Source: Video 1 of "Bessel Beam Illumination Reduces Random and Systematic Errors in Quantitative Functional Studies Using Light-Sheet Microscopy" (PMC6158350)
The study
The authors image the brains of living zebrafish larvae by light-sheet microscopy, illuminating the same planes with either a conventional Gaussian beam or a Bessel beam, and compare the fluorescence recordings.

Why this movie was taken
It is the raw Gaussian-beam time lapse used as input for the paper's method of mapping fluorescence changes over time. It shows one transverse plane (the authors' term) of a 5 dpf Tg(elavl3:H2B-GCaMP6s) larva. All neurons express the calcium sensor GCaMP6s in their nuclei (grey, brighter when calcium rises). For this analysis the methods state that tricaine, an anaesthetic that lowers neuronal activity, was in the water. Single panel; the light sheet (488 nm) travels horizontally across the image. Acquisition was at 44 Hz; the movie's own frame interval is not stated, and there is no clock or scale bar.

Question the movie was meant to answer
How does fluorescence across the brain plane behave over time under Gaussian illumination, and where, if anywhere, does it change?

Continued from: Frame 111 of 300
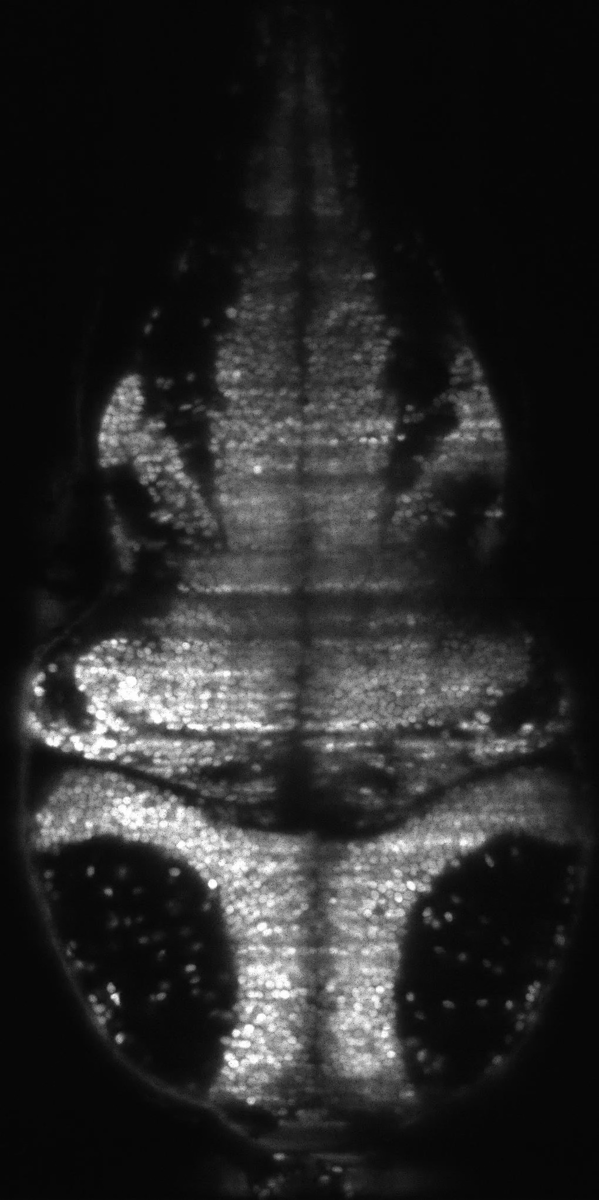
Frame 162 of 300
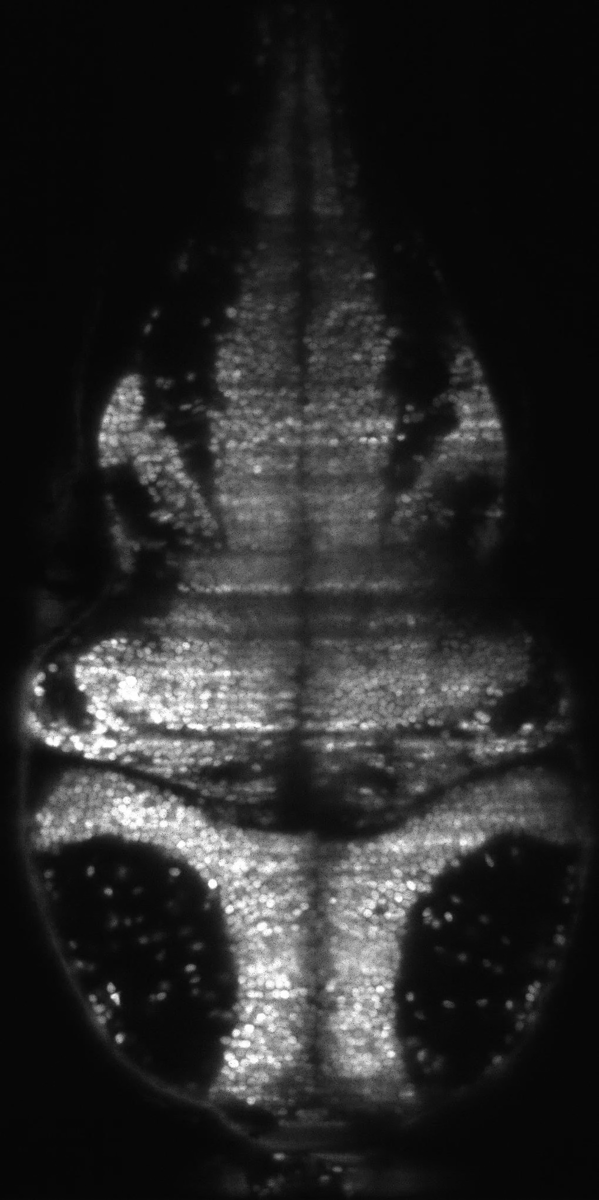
Neurons show no sustained calcium change here: the medial cerebellar cells hold their plateau and the rostral midline group loses only a little more. The lateral hindbrain cluster and the bright nucleus at the tectal neuropil border still stand out, which favours stable properties of those cells.

The tectum is busy with light rather than firing. Three bright fronts drift rostrally across both tectal halves between frame 111 and about 153, and as each passes the same neuropil nucleus, it brightens to about twice its usual level, near frames 118, 129 and 144. The unequal gaps do not suggest a heartbeat rhythm; single cells entering one vessel irregularly would fit better. By frame 162 the tectal rows have returned to their usual level.

The rostral hindbrain nucleus beside the midline goes up and down repeatedly, and dips again around frame 159, dims by about a sixth and partly recovers within two frames, without moving. Most nuclei in its row dip with it. If frames are 1/44 s apart, this is much faster than nuclear calcium clearance and GCaMP6s unbinding, so a shadow or ray crossing the row explains it. The record remains compatible with tricaine-suppressed spiking, but slow or sparse activity cannot be excluded.

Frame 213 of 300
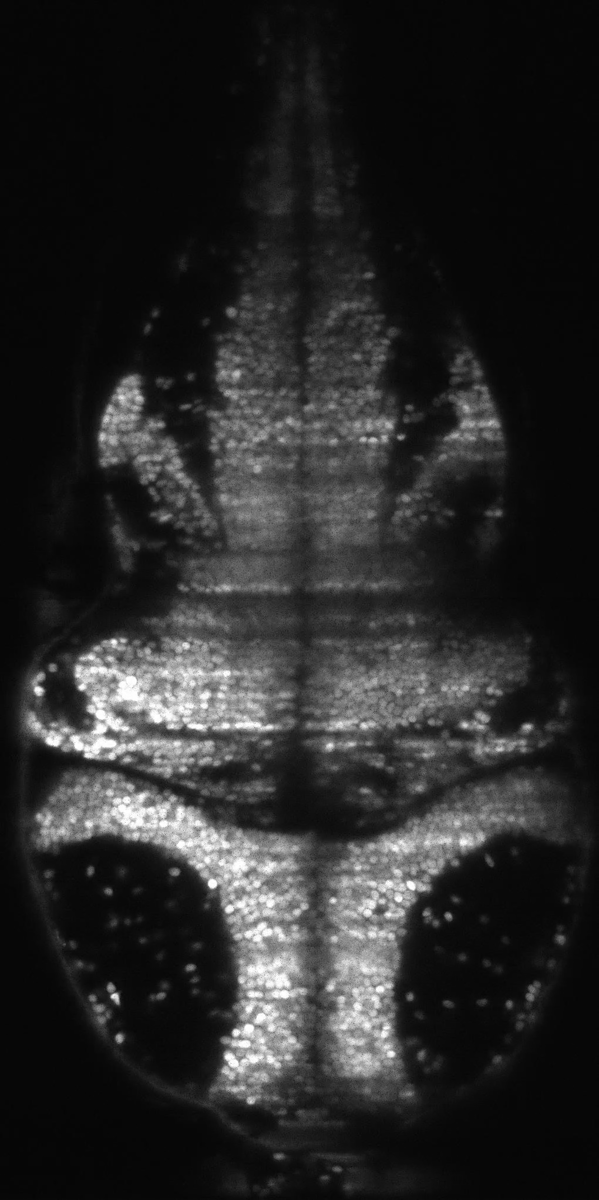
Neurons end this interval in nearly the same fluorescence state, with no hindbrain, cerebellar or tectal group settling at a new calcium level. What varies is again confined to thin rows along the light path. One bright front, slower than the others, drifts rostrally across both tectal halves from about frame 165 to 204 and almost stalls towards its end. The neuropil nucleus in its path brightens for about ten frames around frame 186, longer than before, as expected if the cell is lit for as long as the front takes to cross it. A new front enters near frame 208. Fluctuating light, probably from passing blood cells, explains this better than activity. A map of fluorescence change would therefore tend to trace the light's route as well as neurons.

The medial cerebellum and tectum stay level over this interval, but the tectum now sits about 10% below its start, so a slight general bleaching or sensor darkening is possible. It is far too small to account for the rostral midline group, which has lost about three quarters. A calcium fall or a darkening peculiar to those cells remains possible. The overall steadiness fits tricaine-suppressed spiking without proving it.

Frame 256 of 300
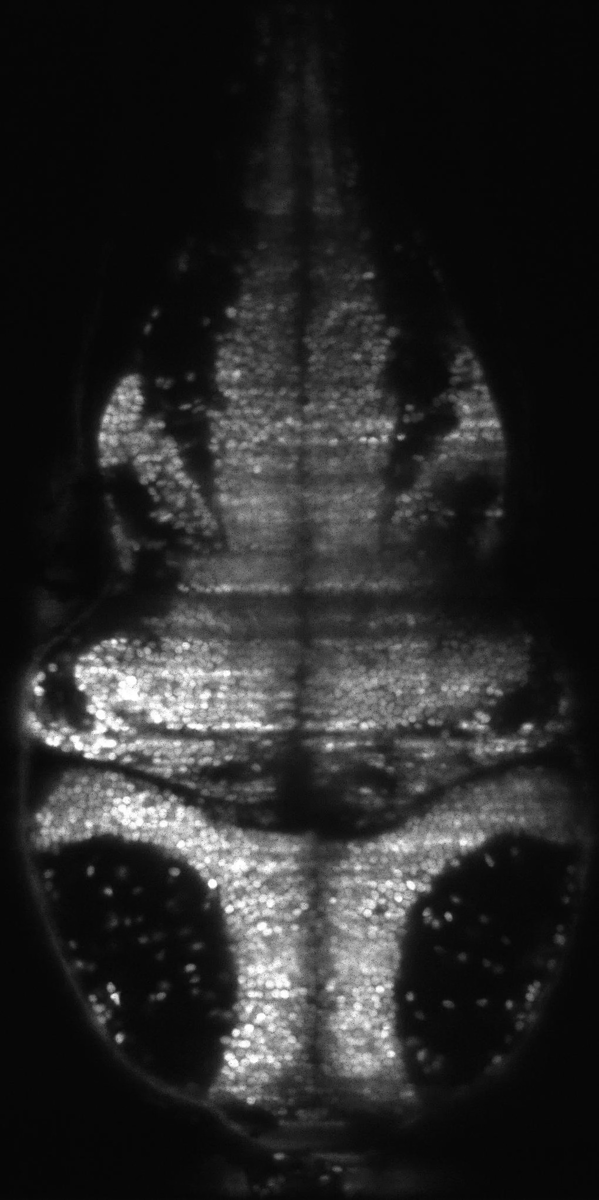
Neurons end this interval in essentially the same fluorescence state: no hindbrain, cerebellar or tectal group has moved to a new calcium level, and nuclei hold their positions. Two more bright fronts drift rostrally over the periventricular tectal neurons, around frames 208 to 223 and 225 to 250. The neuropil nucleus in their path flashes with each, near frames 219 and 242, so passing light still explains these changes better than firing.

Elapsed time now adds weight to the steadiness. At 44 Hz acquisition, successive frames cannot be closer than 1/44 s, so at least about 5.8 s have passed. In other work, H2B-GCaMP6s decays with a time of 3.5 to 4.1 s (PMC8154985), so a neuron that was bright at the start only because of an earlier burst should have faded noticeably. The nucleus at the tectal neuropil border has not, even though its centre is close to the recording's brightness ceiling and a small loss could be hidden. High sensor level, good focus or persistently raised calcium is more likely. Tricaine-suppressed spiking remains compatible, but small or sparse responses could still hide under the stripes.

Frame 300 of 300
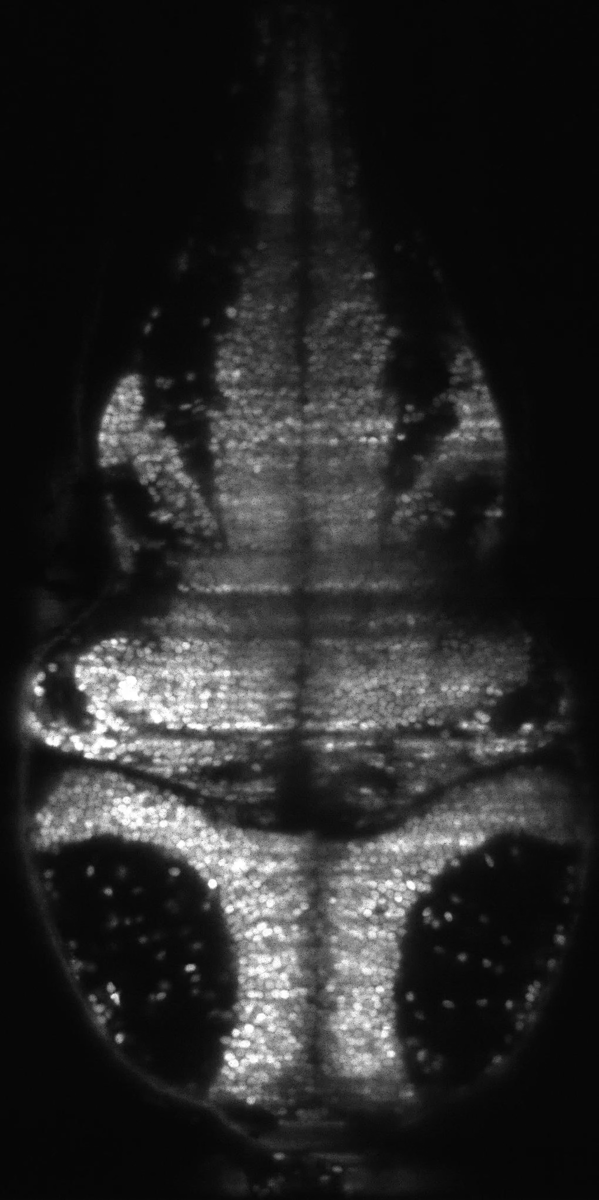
Neurons end the recording with no group settling at a higher calcium level, but not all end where they began. Medial cerebellar cells remain about a quarter below frame 2 on both sides and the rostral midline group three quarters below, both on a plateau; the tectum is about a tenth down and the hindbrain close to its start.

In this interval several bright fronts drift rostrally across stationary periventricular neurons in both halves. The neuropil nucleus in their path flashes at about frames 274, 293 and 299, each time for two or three frames, and two fronts overlap on the tectum at the end.

This recurrence points to a repeated disturbance of the light, probably blood cells crossing the beam through the same vessel. The flashes are unevenly spaced, 19 and then 6 frames apart, so they do not show a heartbeat rhythm.

Across the movie, brief changes follow the light path, while the only lasting changes are early declines in particular cell groups. The absence of new rises fits tricaine-suppressed spiking; sparse activity could still be hidden beneath the flicker.

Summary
Neurons report calcium through nuclear GCaMP6s: spikes admit calcium, the sensor brightens, and in other work the H2B form decays with a time of 3.5 to 4.1 s (PMC8154985). Across 300 frames (at least about 6.8 s at 44 Hz), nuclei stayed in place, and most hindbrain and lateral cerebellar neurons ended within about a tenth of their starting brightness. No group showed a sustained rise.

Two groups dimmed from the start. Medial cerebellar cells on both sides lost about a quarter of their fluorescence, two thirds of it by frame 15, then held a plateau. The rostral midline group, possibly pineal or habenular, lost a third by frame 15 and three quarters in all. Lateral cerebellar cells in the same rows and the tectum lost only about a tenth or less.

Superimposed flicker followed the light path. About ten bright fronts drifted rostrally across the tectum from frame 32 onwards, while faint streaks in the rostral hindbrain drifted caudally. Refraction by blood cells probably caused them. One hindbrain nucleus that seemed to flicker alone moved together with its row. The first frame was also lit less in the hindbrain.

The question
The movie answers where fluorescence changes, but only partly why. Brief changes occur in thin rows along the light path, in the hindbrain and periventricular tectum (frames 2, 59, 111, 300). Their drift across stationary nuclei favours moving light over firing. The hindbrain also ripples as a whole by a few per cent about every eight frames, from a cause not established here. A lasting decline affects the medial cerebellum and rostral midline group (compare frames 2, 15, 59 and 162). It follows cell groups rather than rows, so uneven light does not explain it, but its cause is unresolved. The lack of rises fits tricaine-suppressed spiking, though in other work tricaine lowered forebrain and medulla activity without significantly lowering that of tectum or cerebellum (PMC11458748). Sparse activity could remain hidden, and without a known frame interval or a calcium-independent reference, the movie cannot separate every calcium change from illumination.

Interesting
1. Medial cerebellar neurons and the rostral midline group dim early, with time constants of roughly 20 and 30 frames. If frames are 1/44 s apart, that is about 0.5 and 0.7 s, too fast for H2B-GCaMP6s to follow falling calcium, which would favour photoswitching; if frames are further apart, calcium relaxing after a response to laser onset fits. The companion Bessel recording of the same plane starts with these groups bright and shows a similar fall, so the signal recovers between recordings and permanent bleaching is unlikely. I am confident of the dimming, not its cause. Repeated dark intervals, with nuclear GFP or another calcium-insensitive label as control, would separate the two; marker lines would identify the midline cells.

2. Bright fronts drift rostrally across tectal neurons, and one neuropil nucleus flashes as most of them pass, first at frame 52 and last at 299, at irregular intervals. The flash often has dark margins before and after, as a lens-like object would give. I am confident light is moving, less sure blood moves it, although blood cells were blamed for similar streaks elsewhere (PMC3620503). Labelling erythrocytes, recording heartbeat or briefly stopping flow would test this.

3. The bright nucleus at the tectal neuropil border persists throughout. High sensor level or good focus is likelier than raised calcium, with moderate confidence, since its centre lies near the brightness ceiling. A nuclear reference fluorophore and a depth stack would distinguish them.

